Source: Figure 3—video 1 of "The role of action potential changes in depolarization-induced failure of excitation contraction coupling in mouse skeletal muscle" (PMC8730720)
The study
The authors work on extensor digitorum longus (EDL) muscles dissected from mice. They raise extracellular K+ to depolarise the resting potential of the fibres, and combine intracellular recording of action potentials with calcium imaging to relate resting potential, action potentials and calcium release.

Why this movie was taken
It shows calcium imaging of one fibre during infusion of solution with 16 mM K+ (control solution is 3.5 mM). Muscle fibres express GCaMP6f (parvalbumin-Cre driven; shown in grey, brighter when calcium rises). Contraction is blocked with BTS. The impaled fibre is in the middle of a ×40 field; current is injected every 5 s through an intracellular electrode located to the left of the image, too dim to be seen. The movie covers close to 3 min. The methods give 48 frames at 30 frames/s for each stimulus, so the time between bursts may be cut out (not stated for this file). No clock or scale bar is visible in the frames supplied.

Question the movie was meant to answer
How does the calcium signal evoked by each stimulus behave over time, and along the visible length of the fibre, during the high-K+ infusion?

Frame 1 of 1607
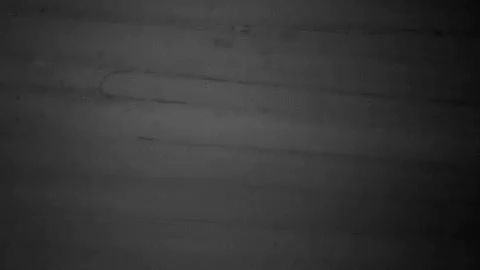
The EDL fibres are at or near rest, with calcium low in the cytosol: GCaMP6f gives only a dim, smooth signal along the parallel fibres, and none stands out as strongly active. The middle fibre, the impaled one, is slightly brighter than its neighbours. Uneven illumination, more reporter, higher resting calcium or the last calcium from a stimulus given before the movie starts could all explain that. The thin dark lines running along the fibres, one of them a hairpin, are probably fibre borders and capillaries.

Normally, injected current brings the membrane to threshold, and sodium channels carry an action potential along the fibre and into the T-tubules. There Cav1.1 senses the voltage and opens RyR1, releasing calcium from the sarcoplasmic reticulum; parvalbumin and SERCA then clear it. With BTS blocking myosin, the fibre should light up without shortening. GCaMP6f is slower than the calcium transient itself, so its decay will outlast the true one.

Raising K+ from 3.5 to 16 mM depolarises the resting membrane. Modest depolarisation may enhance release per action potential, while further depolarisation inactivates sodium channels until spikes shrink or fail. Repeated stimuli will test which effect dominates, and whether failure is uniform or leaves calcium release only near the electrode. This frame cannot show how far the K+ has already acted.

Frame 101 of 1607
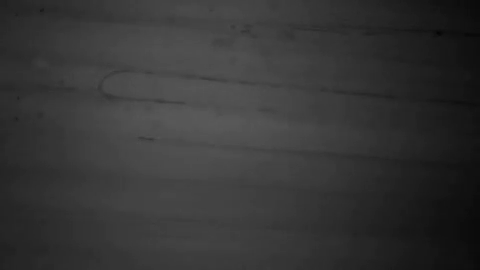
The impaled fibre has responded to two stimuli and recovered from both: injected current triggered calcium release along its whole visible length, and the calcium was then cleared. Its GCaMP6f signal first sinks by about 4% over some 20 frames, probably the tail of a response that began before the movie. It then jumps at frame 31 and again at about 77, rising within 3-6 frames and falling with a time constant near 6 frames until it is close to rest by 95-101. If playback keeps the 30 frames/s acquisition rate, the rise took under 0.2 s and the decay constant is about 0.2 s, set partly by indicator kinetics as well as by parvalbumin and SERCA.

Relative to the resting light, release is as large far from the electrode as near it. That fits a propagated action potential, although passive depolarisation can also spread over several hundred micrometres. Enough sodium channels are probably still available. The neighbours show no release of their own, as expected of electrically separate fibres; each stimulus adds only about 2% to the light of the whole field, too uniform to be calcium. Fibre borders do not move measurably, so BTS is holding.

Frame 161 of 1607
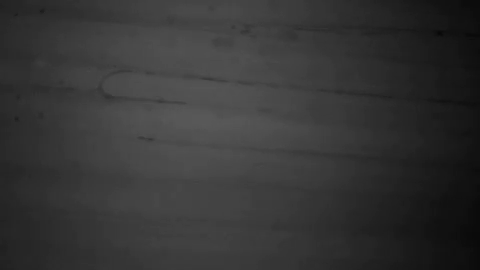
The impaled fibre has responded to another stimulus with a full-length calcium release and cleared it again, so excitation-contraction coupling is still working. GCaMP6f is at baseline at frame 121, jumps by 124, is still bright along the whole visible fibre at 131, only faintly raised at 141 and about back to rest by 151-161. Release again reaches the end far from the electrode as strongly as the near end, which fits a propagated action potential and enough available sodium channels. Its total size is within a few percent of the response at 77.

The three responses so far are 46-47 frames apart. With stimuli every 5 s, that is close to the 48 frames recorded per stimulus, so bursts have probably been joined with the gaps removed; some 34 bursts would also account for nearly 3 min of infusion. SERCA and parvalbumin therefore probably had about 5 s of real time, mostly unseen, to restore the fibre between stimuli. Resting signal shows no obvious build-up, and neighbouring fibres stay quiet. Any potentiation or failure from the rising K+ is not yet evident.

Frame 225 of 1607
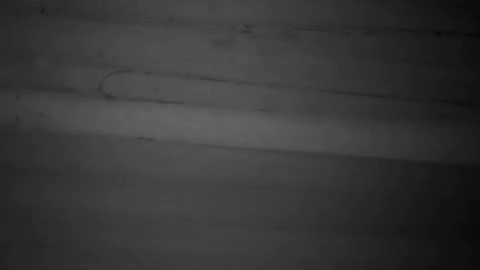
The impaled fibre is clearing calcium from a fresh release, its second over this interval, so excitation-contraction coupling has answered both stimuli. After the first, GCaMP6f is already bright along the whole visible fibre at frame 177, faint by 189 and near rest from 195 to 213. It then jumps between 213 and 219, again from end to end, and is falling but still clearly raised at 225.

The stronger signal at 219 than at 177 need not mean potentiation: with a repeat of 46-47 frames, 177 falls later in its transient and lies closer to 225. Summed over each response, the two releases agree within several percent, though comparison with the response at 77, caught at the same point as this interval's first, hints at a rise of a few percent.

Both releases reach the end far from the electrode, so action potentials are probably still propagating, with enough sodium channels available despite any K+ depolarisation. The return to a low baseline before the second release argues against marked calcium build-up, and the neighbouring fibres stay quiet.

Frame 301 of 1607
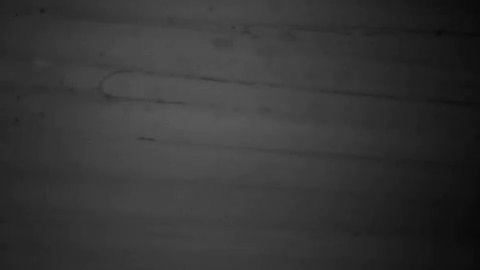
The impaled fibre has released calcium once more and pumped it away, so it is at rest again before the next stimulus. GCaMP6f is at baseline at frame 259, brightest along the whole visible fibre at 265, down to about a third by 271, faint at 277-283 and flat from 289 to 301. The steep early fall with a weaker tail would fit calcium binding to parvalbumin and uptake by SERCA, blurred by slow calcium release from the indicator.

The peak is about 3% above the one sampled at the same point two stimuli earlier, so release is at least fully maintained. The baseline is also unchanged.

The fibre's two ends light together within this sampling. An action potential travelling at metres per second would cross the field in under a millisecond, too fast to follow here. Full-length release alone does not prove propagation, because passive depolarisation can spread over several hundred micrometres; propagation is likely but needs the voltage recording to confirm it.

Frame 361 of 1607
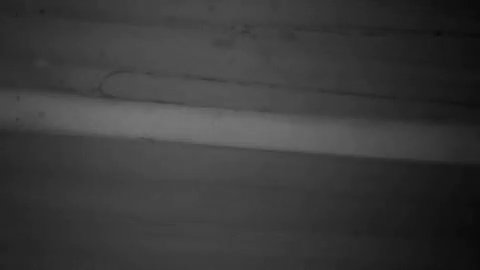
The impaled fibre has completed another release and recovery, and a further stimulus has just released calcium again, so rising K+ has not yet stopped excitation-contraction coupling. GCaMP6f is bright along the whole visible fibre at frame 311, faint by 321 and flat from 331 to 351. It is raised from end to end again at 361.

The weaker signal at 361 does not show a loss of release: 361 falls a few frames later in its response than 311, already in the steep decay. Summed over the response, release at 355-361 is at least as large as at 310, and its peak is about 2% above the one sampled at the same point two stimuli earlier. Release has therefore crept up slightly since the start, if anything.

The fibre dims along its whole visible length at 361, with no loss confined to the end far from the electrode. The unchanged baseline suggests that SERCA, with parvalbumin buffering, is still restoring low calcium between stimuli; the neighbours remain quiet.

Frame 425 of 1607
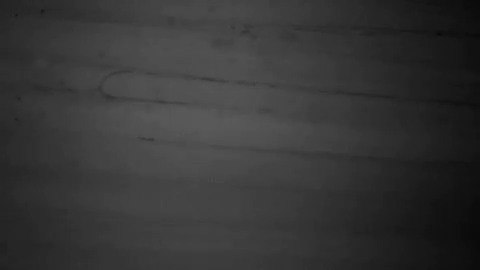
The impaled fibre finished clearing the release seen at 361, rested, then fired and recovered again, so excitation-contraction coupling is holding steady. GCaMP6f is nearly at baseline by 377 and flat from 383 to 401. It is bright along the whole visible fibre at 407, about half as strong by 413, faint at 419 and close to rest at 425.

Frames 361 and 407 fall at nearly the same point in successive responses and are similarly bright, so a large change in release between these two stimuli is unlikely. The decay also resembles the one after 265, three stimuli earlier, giving no sign of slower SERCA uptake or saturated parvalbumin.

This stability does not mean that the membrane potential is unchanged. K+ must first diffuse into the muscle, and in other work the large chloride conductance of muscle slows K+-induced depolarisation. The fibre may be depolarising while enough sodium channels remain available; only the voltage recording can tell.

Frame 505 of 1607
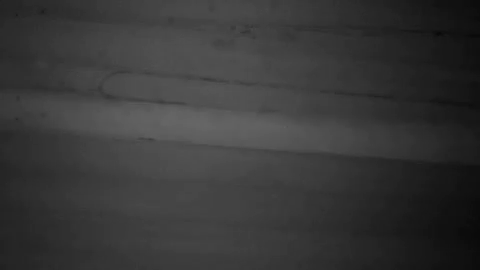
The impaled fibre has answered two more stimuli with full-length calcium release, so excitation-contraction coupling still works roughly 50 s after the first response if each represents 5 s. GCaMP6f is bright and already past its peak at frame 457, faint by 463 and flat from 475 to 493. It then jumps by 499 along the whole visible fibre, and well over half of that rise has gone by 505.

The very bright signal at 499 mostly reflects sampling, because it falls near the start of its transient. Comparison of responses caught at the same point does show a slow, modest gain: the peak near frame 451 is about a tenth larger than at 79, near the electrode and far from it alike, and the gain has almost levelled off. In other work small K+ rises potentiate muscle force before larger ones depress it (PMC10615939), so early K+ depolarisation may be enhancing release, though repeated stimulation alone could also do so.

The resting signal has not risen beyond the slight drift of the whole field, so SERCA and parvalbumin are probably still keeping pace, with no sign of sustained calcium entry or leak.

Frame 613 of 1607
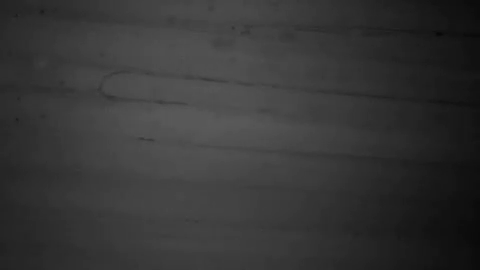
The impaled fibre has twice released calcium along its whole visible length and cleared it, so rising K+ has still not blocked excitation-contraction coupling, about 60 s after the first response if each represents 5 s. One release begins at frames 541-544. GCaMP6f is flat again from 565 to 583, very bright by 589, less than half as raised at 595, faint at 601-607 and back to rest at 613.

Both responses match those sampled at the same points two stimuli earlier within 1-2%, so the earlier slow gain has stopped and release sits on a plateau. The decay constant stays near 6 frames, with no sign of slower SERCA uptake or saturated parvalbumin.

The end far from the electrode brightens and dims with the rest, without clear selective loss. Sodium channels probably remain sufficiently available for action potentials, although the optical signal alone cannot show that spikes are full-sized: RyR1 release may be maintained as spikes shrink.

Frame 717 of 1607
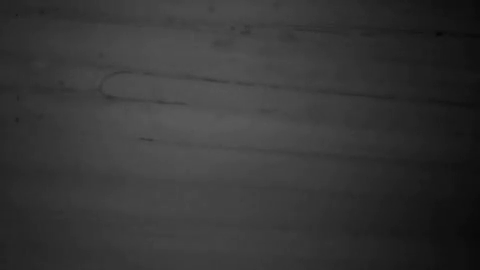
The impaled fibre remains excitable about 70 s after the first response (if each represents 5 s), with two more calcium releases and recoveries, one from frame 634 and one from about 681. After the first it is flat at 669-675, very bright along the whole visible fibre at 681, less than half as raised at 687, faint by 693 and back near rest from 699 to 717.

Clearance keeps its earlier speed. Release near the electrode is within 1-2% of its plateau, while the far end gives about 4% less than in the response sampled at the same point two stimuli earlier. A difference that small is not yet a loss of propagation.

The neighbours share the bath but receive no current, and they stay at baseline apart from the faint brightening of the whole field that accompanies each stimulus. K+ has therefore not visibly triggered firing or release by itself. Their resting potential is probably still below the range where Cav1.1 drives substantial RyR1 opening, although GCaMP6f could miss a small rise.

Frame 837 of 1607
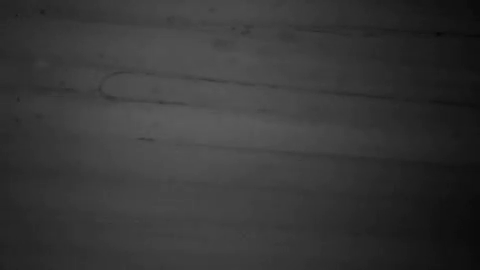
The impaled fibre still couples excitation to calcium release just past the movie's midpoint, about 85 s after the first response if each represents 5 s. It has answered three stimuli, from frames 727, 775 and 819. After the second, GCaMP6f is faint at 789 and at rest from 795 to 813; it is then very bright from end to end at 819, less than half as raised at 825, faint by 831 and nearly at baseline at 837.

Clearance has not slowed, but release is now slipping by a few percent every two stimuli, and slightly faster at the end far from the electrode. By 819 that end gives about 10-15% less than the near end, relative to the early responses. A spike that shrinks a little as it travels would give this gradient.

With typical internal K+, the K+ equilibrium potential in 16 mM K+ would be near −60 mV. In other work about half of the sodium channels are fast-inactivated near −67 mV (PMC10615939), so the membrane is probably still approaching that level, or enough channels remain in reserve. The quiet neighbours and the resting signal give no sign of sustained calcium leak.

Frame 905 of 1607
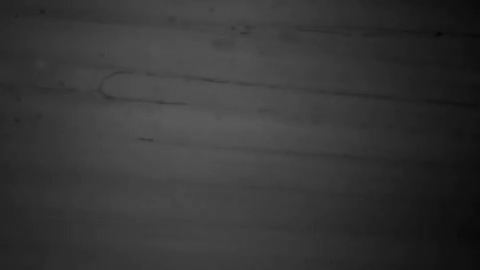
The impaled fibre has answered another stimulus and returned to rest, so excitation-contraction coupling continues about 90 s after the first response, if each represents 5 s. GCaMP6f is flat at frames 857-863, very bright along the whole visible fibre at 869, less than half as raised at 875, faint at 881 and near rest from 887 to 905.

The loss of release is nevertheless becoming measurable. Against the response at 589, caught at the same point, the near end is down about 5% and the far end about 12%, with no slowing of clearance. A slow loss that grows with distance from the electrode fits sodium channels starting to inactivate and the spike weakening along the fibre.

The strong release from a baseline no higher than the drift of the whole field suggests that SERCA is returning most of the released calcium to the sarcoplasmic reticulum between stimuli. An emptying store should also reduce release at both ends alike, so lost excitability is the likelier cause. The unstimulated neighbours stay quiet.

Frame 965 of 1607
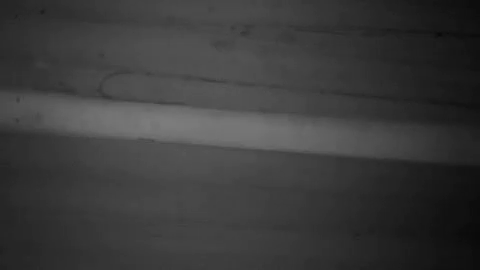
The impaled fibre has completed another calcium release and recovery, then released again about 100 s after the first response, if each represents 5 s. GCaMP6f is bright along the whole visible fibre at frame 915, faint at 925 and near rest from 935 to 955. It is raised from end to end again at 961-965.

The weaker signal at 965 than at 915 is mostly sampling, because 965 falls later in its response. Responses caught at the same point show the real trend: at 961 the near end has lost about 9% of its plateau and the far end about 20%. Release is still full-length, but the far end now gives roughly a fifth less than the near end, relative to the early responses.

Propagation is therefore probably weakening before the electrode end suffers much. Sodium channels that inactivate as K+ depolarises the fibre leave less current to regenerate the spike, so it may lose height as it travels. K+ reaching the far end earlier or at higher concentration would look similar. Resting signal and neighbouring fibres show no rise of their own.

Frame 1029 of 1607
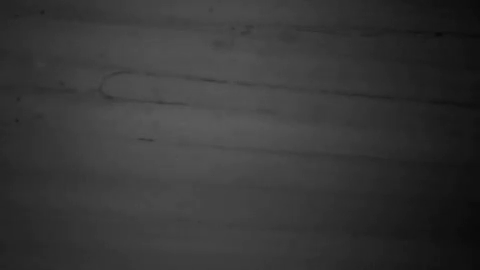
The impaled fibre has released calcium and recovered again, about 105 s after the first response if each represents 5 s, so high K+ has still not blocked excitation-contraction coupling. GCaMP6f is flat at frames 981-999, very bright along the whole visible fibre at 1005, less than half as raised at 1011, faint by 1017 and near rest at 1023-1029.

Release goes on declining. Compared with the response at 727, caught at the same point, the near end is down about 9% and the far end about 18%, and the loss lies almost wholly in the farther half of the visible fibre. The steepening gradient fits a spike that regenerates less and less well away from the injected current.

Clearance is as quick as before, which suits a fast fibre with abundant SERCA and parvalbumin, the type a parvalbumin-Cre driver would favour. The low baseline also argues against substantial calcium leak at the electrode. The neighbours remain quiet.

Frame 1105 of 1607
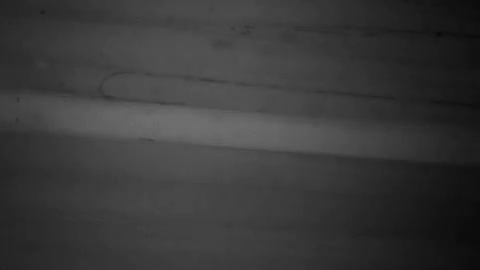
The impaled fibre has answered two more stimuli, so excitation-contraction coupling persists about 115 s after the first response, if each represents 5 s, but release is now clearly smaller. GCaMP6f is bright but already past its peak at frame 1057, faint by 1063-1069 and near rest from 1075 to 1093. It is very bright from end to end at 1099, then clearly dimmer but still raised at 1105.

Against the response at 727, caught at the same point, release at 1099 is down about 15% near the electrode and 30% at the far end. Both the size of release and its evenness along the fibre are therefore slipping, as expected if sodium channel inactivation is shrinking spikes and weakening their propagation.

The fibre brightens across its full width with the same profile as in early responses, and no dark core appears. In other work K+ depolarisation slows action potentials along the membrane and into the T-tubules (PMC10615939); here tubular excitation probably still reaches deep, though out-of-focus light would blur a small core deficit. Resting signal stays low and neighbours remain quiet.

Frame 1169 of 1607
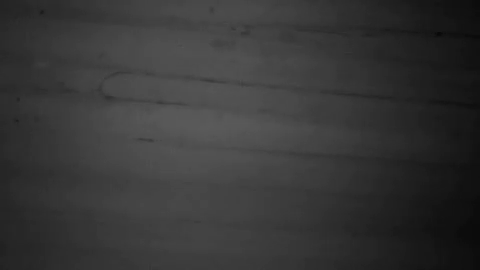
The impaled fibre has released calcium and cleared it again about 120 s after the first response, if each represents 5 s, but release keeps shrinking. GCaMP6f is flat at frames 1121-1145, bright along the visible fibre from 1147 to 1151, much dimmer by 1157, faint at 1163 and near rest at 1169.

Over the whole response the signal is roughly two thirds of its early value near the electrode and about half at the far end. A frame or two of onset shift could change those absolute values, but not the gradient: the far end now gives about a third less than the near end, relative to the early responses.

Sodium channels that stay depolarised can also enter slow inactivation, which in other work builds over seconds to minutes (PMC10615939). A decline this gradual could combine the creeping depolarisation with slow inactivation. The decay is no slower, and neither the resting signal nor the neighbours show calcium building up, so failing clearance is not the problem.

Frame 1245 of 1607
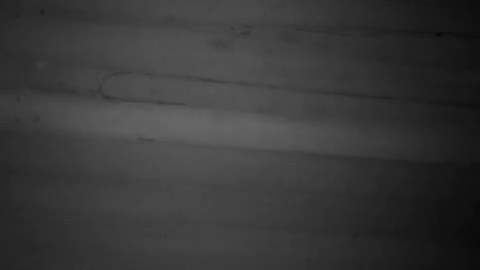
The impaled fibre has answered two more stimuli, about 130 s after the first response if each represents 5 s, with releases that are smaller and increasingly uneven along its length. GCaMP6f is bright from 1192 and still so at 1197, faint by 1203 and at rest from 1209 to 1233. It is raised again from 1237 to 1240, brightest near the electrode, and well down by 1245.

Over the response from 1237 the near end gives about 70% of its early release and the far end only about 45%, while the middle of the visible fibre keeps pace with the near end. The deficit is thus concentrated away from the electrode, as expected of a spike that fades as it travels.

These figures may understate the early loss of calcium. In other work free calcium in fast fibres peaks near 16 µM (PMC8624975), far above GCaMP6f's affinity of about 0.6 µM (PMC12516254), so the indicator compresses changes in large releases. Resting signal and neighbours remain low.

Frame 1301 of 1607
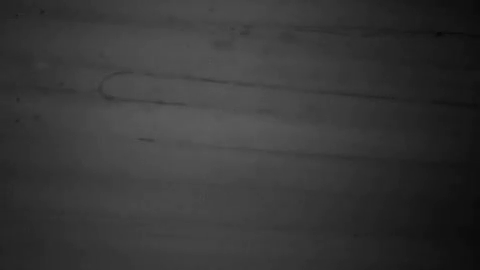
The impaled fibre has cleared one calcium release, then released and cleared again about 135 s after the first response, if each represents 5 s, but release no longer fills its visible length evenly. GCaMP6f is faint by frame 1254, flat from 1264 to 1282, bright at 1285-1292 and nearly at rest by 1301.

Near the electrode the response holds at about two thirds of its early size, while the far end drops to about a quarter, half of what it gave one stimulus before. The light falls off from about the middle of the field onward. The far end is failing first, so the spike is probably becoming decremental: it still starts at the electrode but no longer regenerates fully on the way.

At one stimulus every 5 s, sodium channels have ample time to recover from fast inactivation, and little K+ should build up in the T-tubules from the spikes themselves. The failure therefore points to the bath K+ and resting depolarisation rather than fatigue. The near end clears fully, which argues against a lasting local calcium leak there; the neighbours remain quiet.

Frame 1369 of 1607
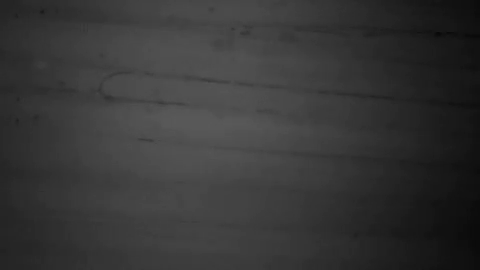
The impaled fibre now releases calcium mainly in the half nearer the electrode, about 140 s after the first response if each represents 5 s. GCaMP6f is flat at frames 1321-1327, raised at 1333, less than half as raised at 1339, faint at 1345 and near rest from 1351 to 1369.

Release is about half its early size near the electrode and in the middle of the field, but only about a tenth at the far end. Uneven light does not explain this: the far end's resting signal is unchanged, yet its rise over rest is now about 10% where it was about 120% in early responses. Propagation along the fibre is therefore failing, while what remains near the electrode still clears at the usual speed.

The remaining release also shows that Cav1.1 still responds to voltage and RyR1 still opens where the depolarisation is large enough. Sodium channels are the likelier weak link, since release would fall away with distance if the spike were losing its regenerative current. Resting signal and neighbours stay low.

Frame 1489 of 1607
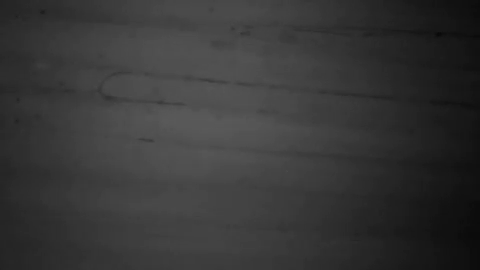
The impaled fibre's calcium release is fading and retreating toward the electrode, so excitation-contraction coupling is failing about 145-155 s after the first response, if each represents 5 s. Three stimuli fall in this interval. GCaMP6f rises from frames 1375, 1423 and 1468 to about 43%, 30% and 20% of the early release near the electrode, while the far end gives about 5%, then 2%, then nothing measurable. The last response is raised at 1471, faint by 1477 and near rest at 1483-1489.

The stretch that still releases calcium shortens as well: release falls to half its near-electrode level about 60% of the way across the field at first, and about halfway by 1471. Partial sodium channel inactivation would do this by leaving a small spike or a local depolarisation that spreads only a short way from the injected current. A graded loss in both size and reach fits that better than all-or-none spikes dropping out.

Clearance is as quick as before and the resting signal is low, which argues against calcium overload; neighbours stay quiet.

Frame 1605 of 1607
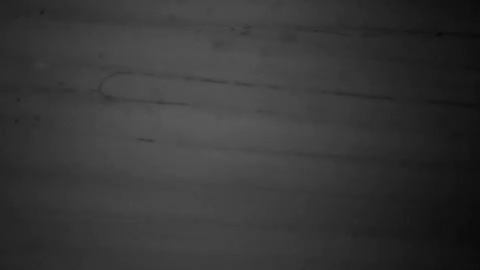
The impaled fibre has almost stopped releasing calcium, so excitation-contraction coupling has failed along its visible length by about 165 s after the first response, if each represents 5 s. Two stimuli fall in this interval. The response from frame 1516 reaches about 12% of the early release near the electrode and is absent beyond mid-field. The one at 1561-1564 leaves only about 2-4%, confined to the quarter of the field nearest the electrode. GCaMP6f is flat thereafter to 1605. Each stimulus also brightens the whole field by 2-3%, neighbours included, so that part is not calcium release.

The loss continues the graded fall in size and reach, as expected if K+ depolarisation inactivates sodium channels until spikes are too small to drive Cav1.1 and RyR1. The small local remnant suggests that current is still being injected but excites only the nearest membrane. A displaced electrode would not easily explain a far-end-first failure, though only the voltage recording can decide. The low, steady baseline argues against calcium overload, and earlier full recoveries make store depletion less likely. Neighbours show no release.

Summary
An action potential entering the T-tubules makes Cav1.1 open RyR1, so the sarcoplasmic reticulum releases calcium. SERCA and parvalbumin then clear it, while BTS prevents contraction. The impaled fibre answers 34 stimuli, one every 46-47 frames from frame 31, and the movie opens in the tail of an earlier one. If each represents 5 s, the visible series spans about 165 s.

Release first grows by about a tenth (79 to 451), holds to about 589, then declines gradually. Along the fibre it is even at first. From about 775 the far end weakens faster: at 961 the near end has lost about 9% and the far end 20%, at 1237 about 30% and 55%, at 1330 about 50% and 90%. Release then shrinks toward the electrode and is nearly gone at 1561. Each response decays with a time constant near 6 frames throughout. The resting signal rises no more than the 3% drift of the whole field, and the neighbours show no release. K+ depolarisation inactivating sodium channels, so that spikes shrink and propagate poorly, is the likeliest cause.

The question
The movie answers both parts. Over time, calcium release rises slightly, holds, then falls over the second half of the infusion, slowly at first and steeply from about 1237. Along the fibre, release is uniform early and fails from the far end first; by 1471 it is measurable only in about the nearer half of the field. The far end's resting light is unchanged, so dim illumination does not explain its loss.

The absolute size of single responses is uncertain by several percent, because onset shifts between frames, but responses caught at the same point agree well and the gradient along the fibre does not depend on timing. GCaMP6f probably compresses the largest releases. The movie cannot tie the changes to resting or action potentials without the voltage record.

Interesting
1. The far end failed first, and the reach of release retreated toward the electrode. The spike may become decremental, leaving local depolarisation to drive the last releases. I am confident of the pattern, less so of the cause; K+ arriving unevenly along the fibre could mimic it. Recording voltage at two sites, or moving the electrode to the other end, would test it.

2. Release grew by about a tenth before it fell, near and far alike. Early depolarisation may enhance release, as small K+ rises potentiate force in other work (PMC10615939), but repeated stimulation could do the same. I am fairly confident of the rise. A lower-affinity indicator and the same stimuli in 3.5 mM K+ would test it.

3. Neither the impaled fibre nor its neighbours showed a resting calcium rise of their own, even as responses failed. Depolarisation may silence excitability without itself opening many RyR1 channels. I am fairly confident that no large rise occurred, but GCaMP6f could miss a small one. A ratiometric indicator with voltage recording would test it.

